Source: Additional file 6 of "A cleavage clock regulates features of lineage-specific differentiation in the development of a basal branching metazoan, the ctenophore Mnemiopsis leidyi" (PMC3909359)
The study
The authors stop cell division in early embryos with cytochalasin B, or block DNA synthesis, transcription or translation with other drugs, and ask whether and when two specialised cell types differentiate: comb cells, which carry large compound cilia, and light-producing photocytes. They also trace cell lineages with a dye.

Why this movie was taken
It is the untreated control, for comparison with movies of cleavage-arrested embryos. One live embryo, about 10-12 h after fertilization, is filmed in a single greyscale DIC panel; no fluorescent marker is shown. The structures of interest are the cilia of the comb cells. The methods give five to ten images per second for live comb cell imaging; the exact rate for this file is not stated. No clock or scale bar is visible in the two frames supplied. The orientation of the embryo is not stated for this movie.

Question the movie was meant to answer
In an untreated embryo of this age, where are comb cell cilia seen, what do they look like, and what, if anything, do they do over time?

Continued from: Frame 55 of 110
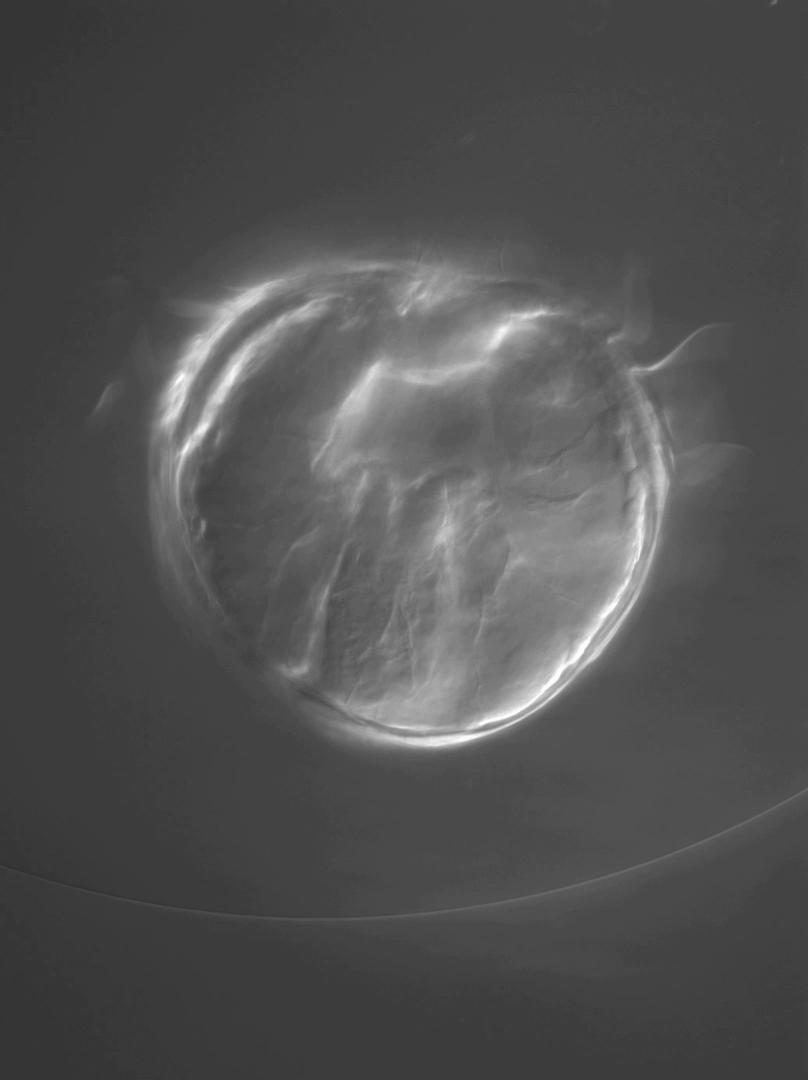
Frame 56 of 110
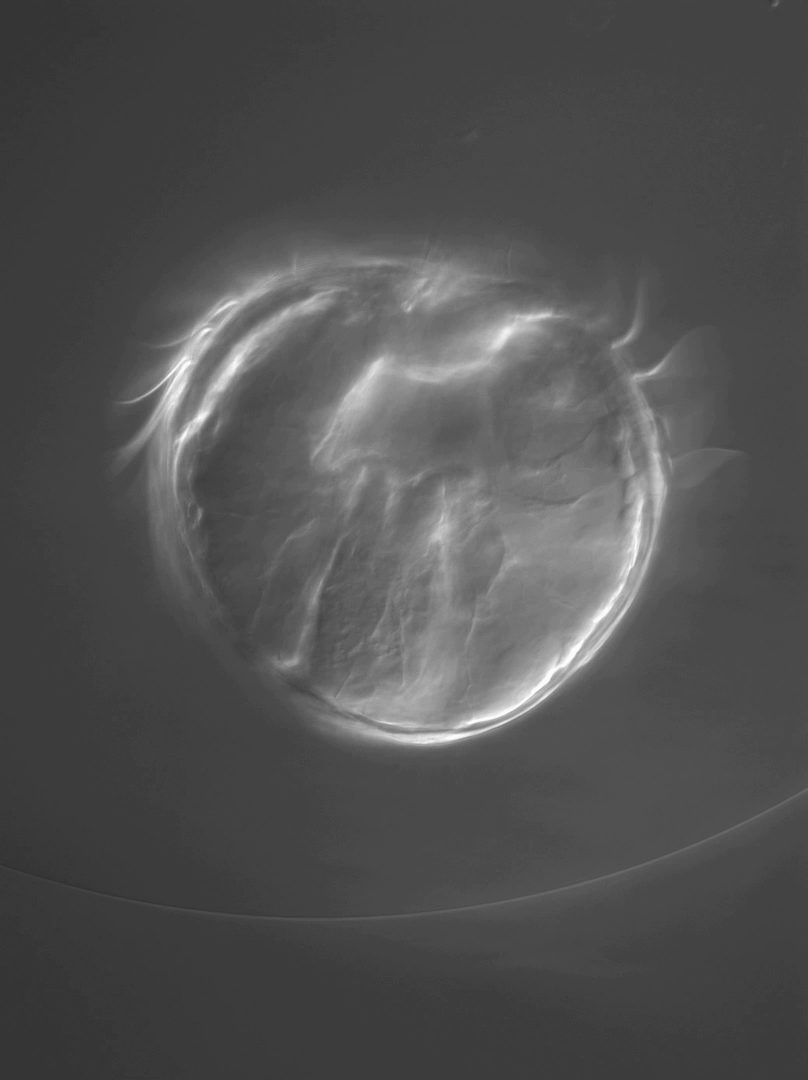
The embryo turns back as the denser comb cells end their stroke: the interior boundaries and the comb-cell flanks shift together by about two degrees, while the surrounding envelope stays fixed, which argues against stage drift. The denser flank moves toward the presumed aboral pole and the sparser flank away from it, reversing the turn that came with the denser group's strong beat.

The denser group ends that swing within one interval, most bundles regaining sharp curves directed away from that pole while the farthest remain blurred, still moving. The sparser group is still active. Its bundle nearest the pole now stands erect, the next has lost its long S and sweeps a faint fan, and the third remains extended.

The turn probably reflects unequal thrust. Aborally directed power strokes on the sparser flank would push that side away from the pole, while recovery on the other could add a reaction in the same rotational sense. A brief recoil is equally possible. It also brings the embryo to nearly eight degrees from its orientation before the sparser group's long run of strokes, so recoil alone cannot explain the whole displacement.

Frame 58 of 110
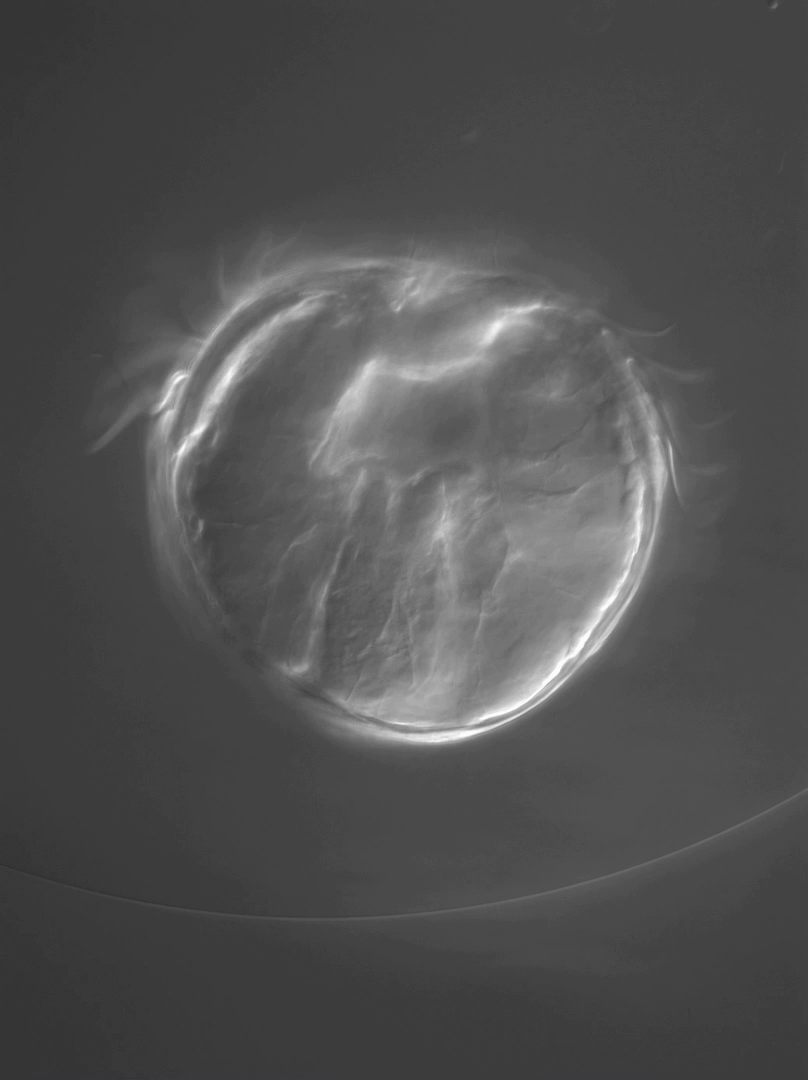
The embryo rocks back as its comb cells stroke again. Its interior boundaries and flanks turn by roughly three degrees over both intervals, opposite to the previous turn, with the denser flank moving away from the presumed aboral pole. Reversals of this size within a few strokes show rocking on top of the slower displacement.

The denser group first finishes recovery, every bundle sharp and curved, then leaves rest within one interval. Bundles nearer the pole become faint, upright fans, while the farthest keep hooked, bright bases and outstretched, blurred tips. Phase is thus graded along the group, with bending strongest near the base in the farther bundles. Such a gradient would suit a metachronal wave, but one frame does not give its direction.

In the sparser group, the erect bundles nearest the pole drop, then most project again, faintly, while the farthest lies sharp against the body. Recovery here, followed by power strokes on the denser flank, probably supplied the reversed torque: recovery would push its flank toward the pole, power strokes on the denser side away from it.

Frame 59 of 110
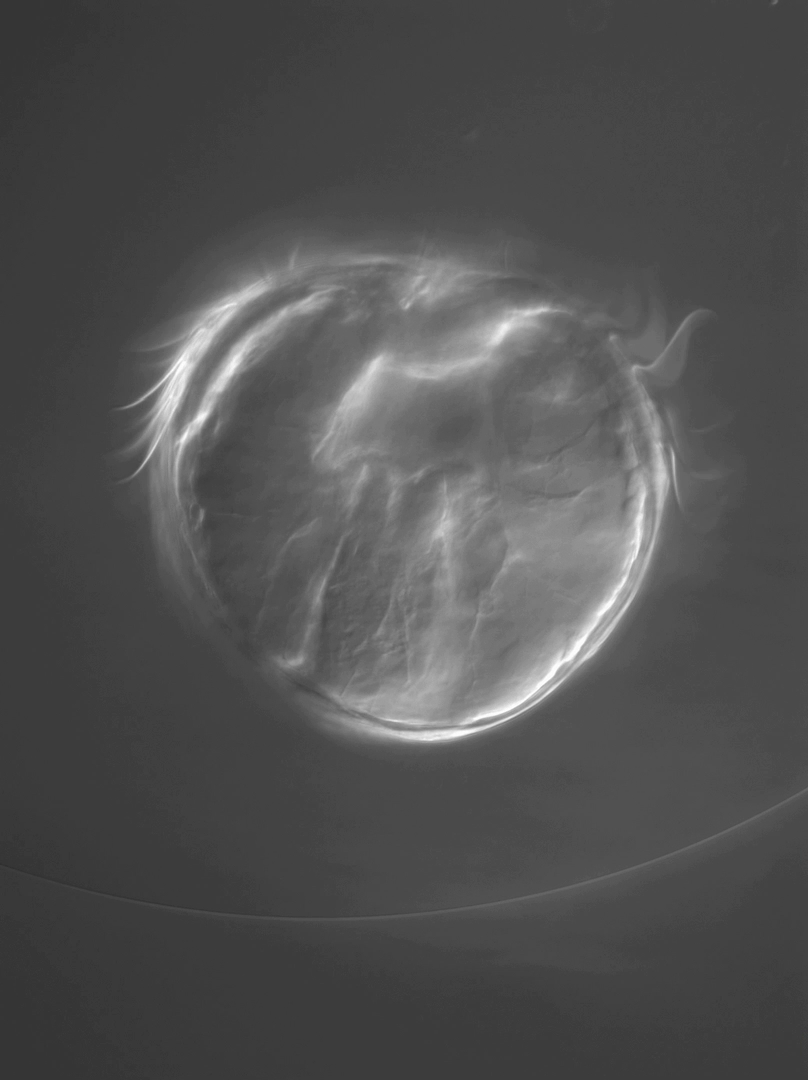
The embryo rocks back the other way as its denser comb-cell group recovers. The interior boundaries and both flanks turn together by about two degrees inside the stationary envelope, carrying the denser flank toward the presumed aboral pole. An earlier turn in this sense also coincided with the end of a denser-group beat, which strengthens the case for stroke-linked rocking. At this small scale, where viscosity matters strongly, the body can probably yield to each stroke and its return.

Within this one interval, the denser group's fans and hooked bases become sharp, overlapping bundles that curve along the flank with tips away from the pole, close to the rest posture. This is probably the end of recovery. Their sweep away from the pole would push this flank toward it.

In the sparser group, a bundle nearer the pole now extends in a strong S beside faint neighbours, while the farthest stays low. Power strokes there could add to the turn, but their direction is unresolved.

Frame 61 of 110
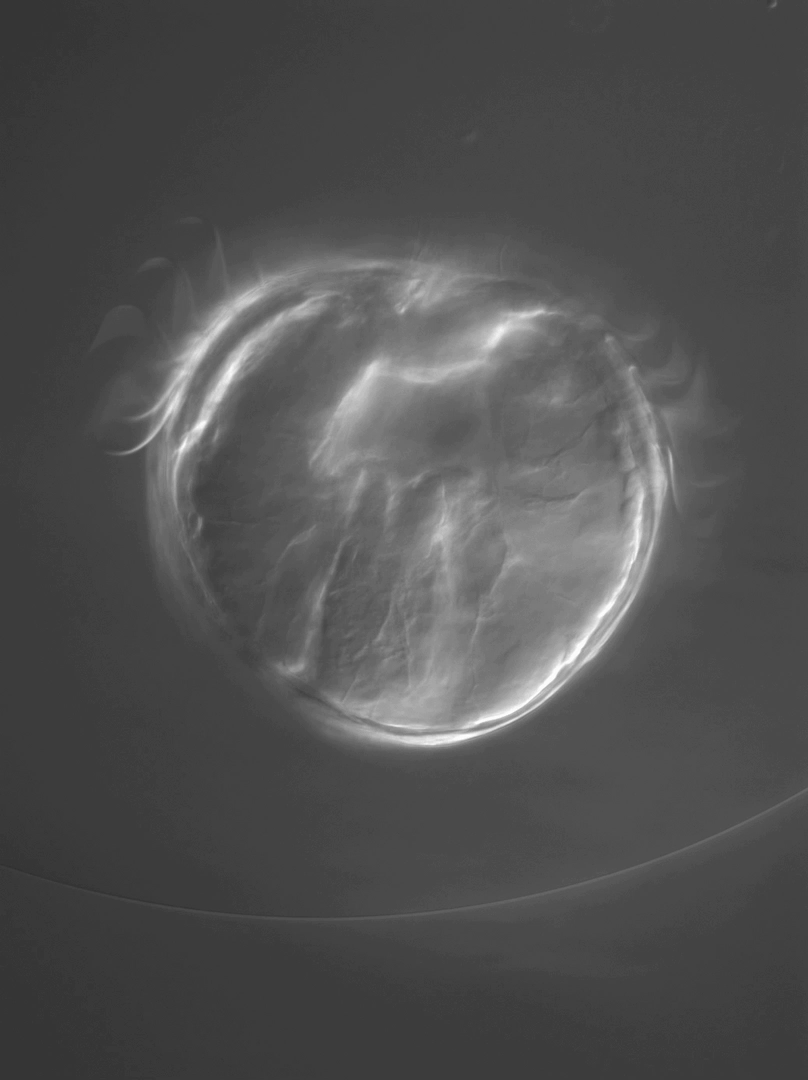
The embryo swings back slightly as its denser comb-cell group leaves its brief rest and fires again. First most bundles keep sharp curves while a far one begins to blur. Within the next interval, those nearer the presumed aboral pole are caught as erect fans with hooked tips, while the farthest are sharply curved away from the pole. Neighbours are again at different phases, but because a far bundle was already moving one frame earlier, this beat does not show a simple start near the pole.

In the sparser group, the S-shaped bundle stays extended and partly straightens while the next bundle away from the pole also stands out. Both are then lost in blurred fans, while the farthest remains low. The sharp S therefore probably marks a slow phase of the cycle, with the fast sweep following.

The body turns only about one degree, carrying the denser flank away from the pole. Some of that turn precedes this group's full stroke, so its thrust alone cannot explain the rocking; recoil or drag from sparser-group recovery probably contributes.

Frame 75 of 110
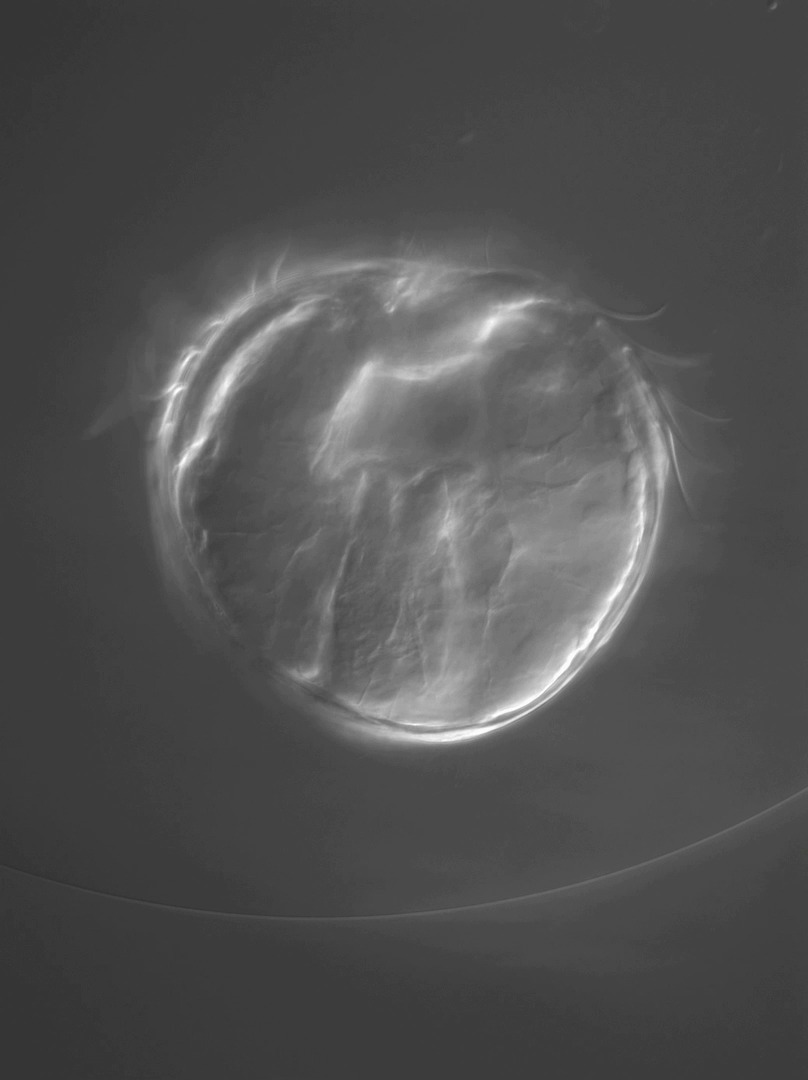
The denser comb-cell group shifts from separate beats with pauses to more sustained activity: it regains sharp curves only briefly here, although other short pauses could be missed between samples. Its far bundles repeatedly sweep out as blurred fans while those nearer the presumed aboral pole bend close to the body with bright, hooked bases. In between, many bundles lie flattened along the flank. The two ends therefore hold different phases, but sampling could alias the rhythm. Excitation of these cells is probably more prolonged.

The sparser group cycles independently. Its bundles stand out, drop low, and then the one nearest the pole forms a sharp S with its tip toward the pole. By the current frame all its visible bundles curve away from the pole, so that S was probably the start of recovery.

The body turns about four degrees with small reversals, carrying the denser flank away from the pole and undoing about half of the earlier opposite turn. As the denser group's beating becomes sustained, the balance of thrust has probably shifted to that flank.

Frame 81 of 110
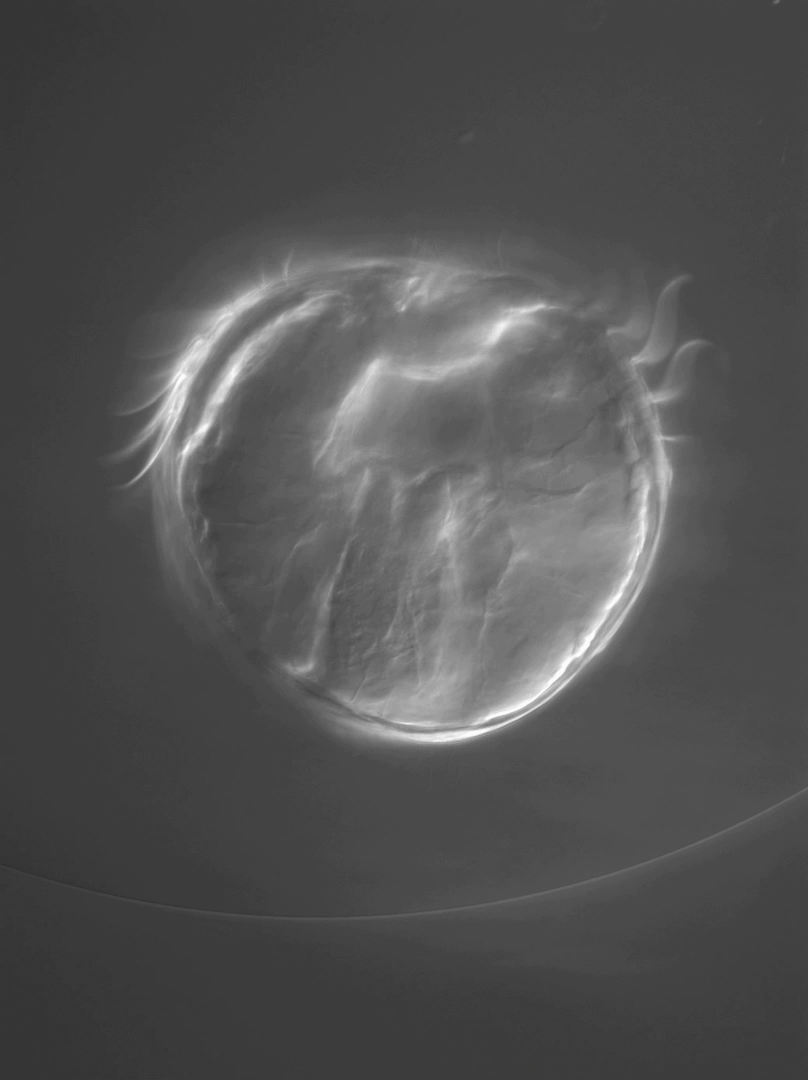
The denser comb-cell group runs through repeated beats with only momentary settling. Its far bundles are caught in blurred sweeps while bundles nearer the presumed aboral pole lie low. Twice, three frames apart, nearly every bundle regains a sharp curve pointing away from that pole. Between these moments the near bundles press close again with bright hooked bases as a fan stands at the far end. This suggests sustained excitation with neighbours out of phase, although sampling may miss beats.

The sparser group briefly lies curved, then its bundles nearest the pole rise as fans while the farthest stays low. It ends with a graded series: long S near the pole, tighter hook next, short straight shaft beyond. Neighbours probably sit at successive phases, with sliding active at different shaft levels.

The denser flank turns about one to two degrees toward the pole at the first settling, back again, and about three degrees toward it by the second, when the sparser group is also stroking. Recovery-stroke reaction and power strokes on the sparser flank could both drive this rocking, which interrupts the slower turn the other way.

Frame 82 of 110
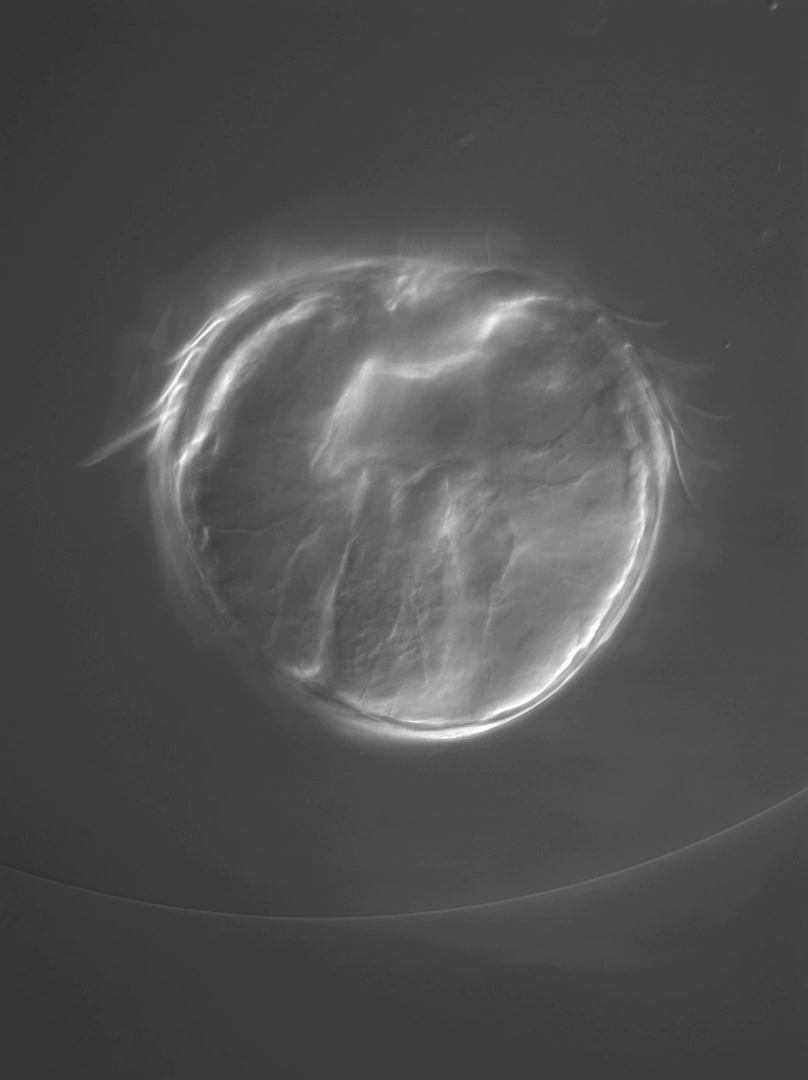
The sparser comb-cell group completes its return while the denser group starts another beat. Within one interval, the sparser group's graded series of S-shapes and hooks gives way to long, smooth bundles that curve away from the presumed aboral pole, the farthest close against the body. The tips had pointed toward the pole, so the simplest reading is that the bends ran off the shafts during recovery. This supports the earlier view of the S as early recovery, although a whole beat could fall between samples.

In the denser group, bundles nearer the pole have gone from sharp curves to low, hooked positions, while one far bundle stands out, slightly blurred. Neighbours again differ in phase.

The body turns back about two and a half degrees in this single interval, one of the fastest turns so far, carrying the denser flank away from the pole. Power strokes there and recovery on the sparser flank would probably add in that rotational sense, so this fits continued rocking.

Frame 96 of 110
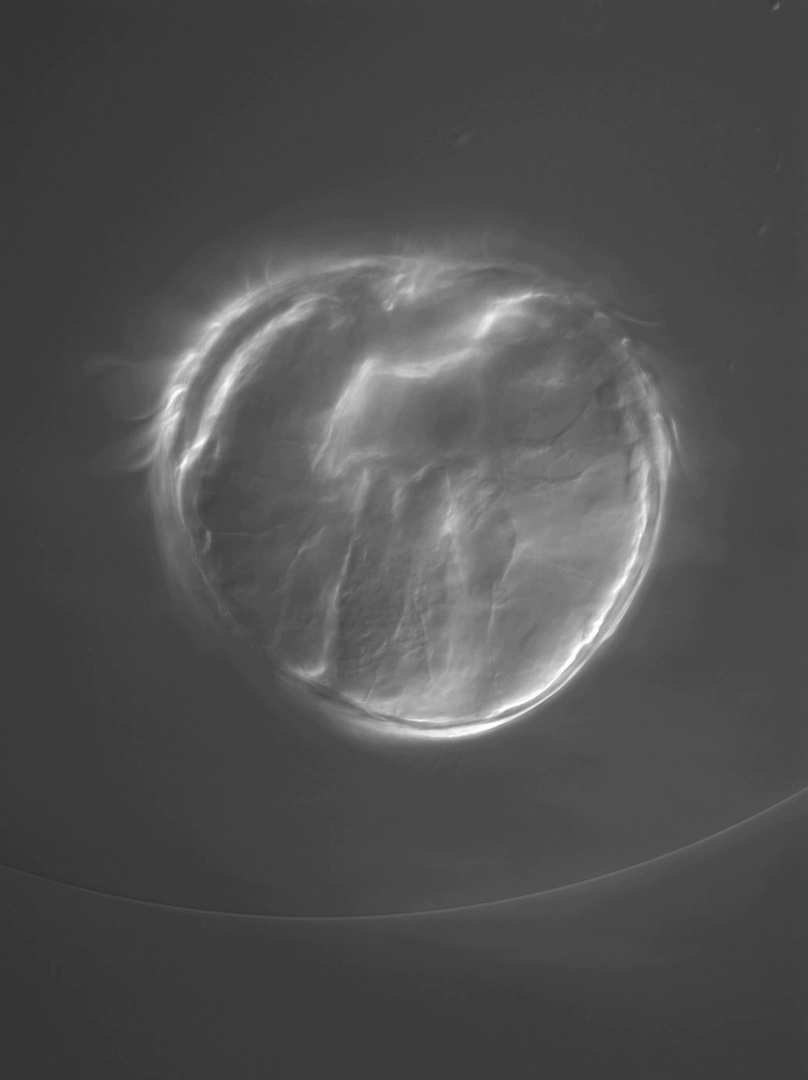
The denser comb-cell group keeps beating, and by the end nearly all its bundles are in motion together. It first regains its sharp, curved rest posture for a single frame, then a far bundle sweeps out above hooked neighbours and others lie flattened along the flank. Over the following frames far bundles repeatedly stand out as sharp hooks or broad fans while the near bundles stay low, and finally blur spreads along the whole group. Short, erect bundles also stand out closer to the presumed aboral pole, probably comb cells whose strokes bring their cilia into focus. Sustained excitation probably drives this, but frames are too sparse to follow a single wave.

The sparser group alternates between blurred fans and smooth curves, fans out again, then lies mostly curved for about five frames while the denser group is most active. The two flanks therefore still keep separate timing.

The embryo first swings the denser flank nearly two degrees toward the pole, then about three degrees away over the next five frames, and ends about one degree from where it began. With the denser group now the more active, a turn away from the pole on that flank is the sense expected from its power strokes.

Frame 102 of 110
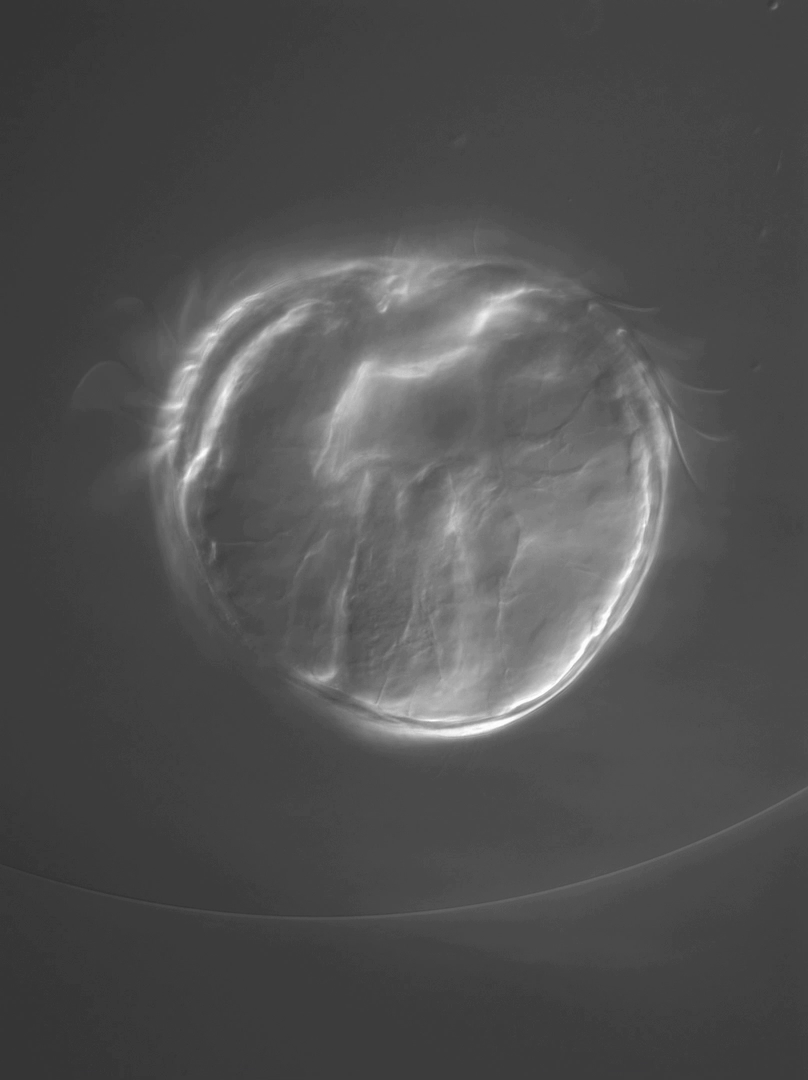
The denser comb-cell group runs through another beat cycle and starts the next, while the sparser group falls into rest. On the denser flank, the far bundles first extend in an S while their neighbours lie low. Bundles nearer the presumed aboral pole then rise as faint fans as the far ones form sharp hooks. The far bundles next straighten and curve away from that pole before fans return, now along most of the group. The fans recur four frames apart, about 0.4-0.8 s at the stated capture rate, although extra beats may be hidden. Near and far bundles again differ in phase, without showing which leads.

The sparser group fans out early, then holds smooth, sharp curves away from the pole through the last three frames. Excitation therefore probably lapses there while it persists opposite.

The body turns about three degrees over those last three intervals, carrying the denser flank away from the pole. Because the sparser group is resting, power strokes on the denser flank are the likely main cause of this turn.

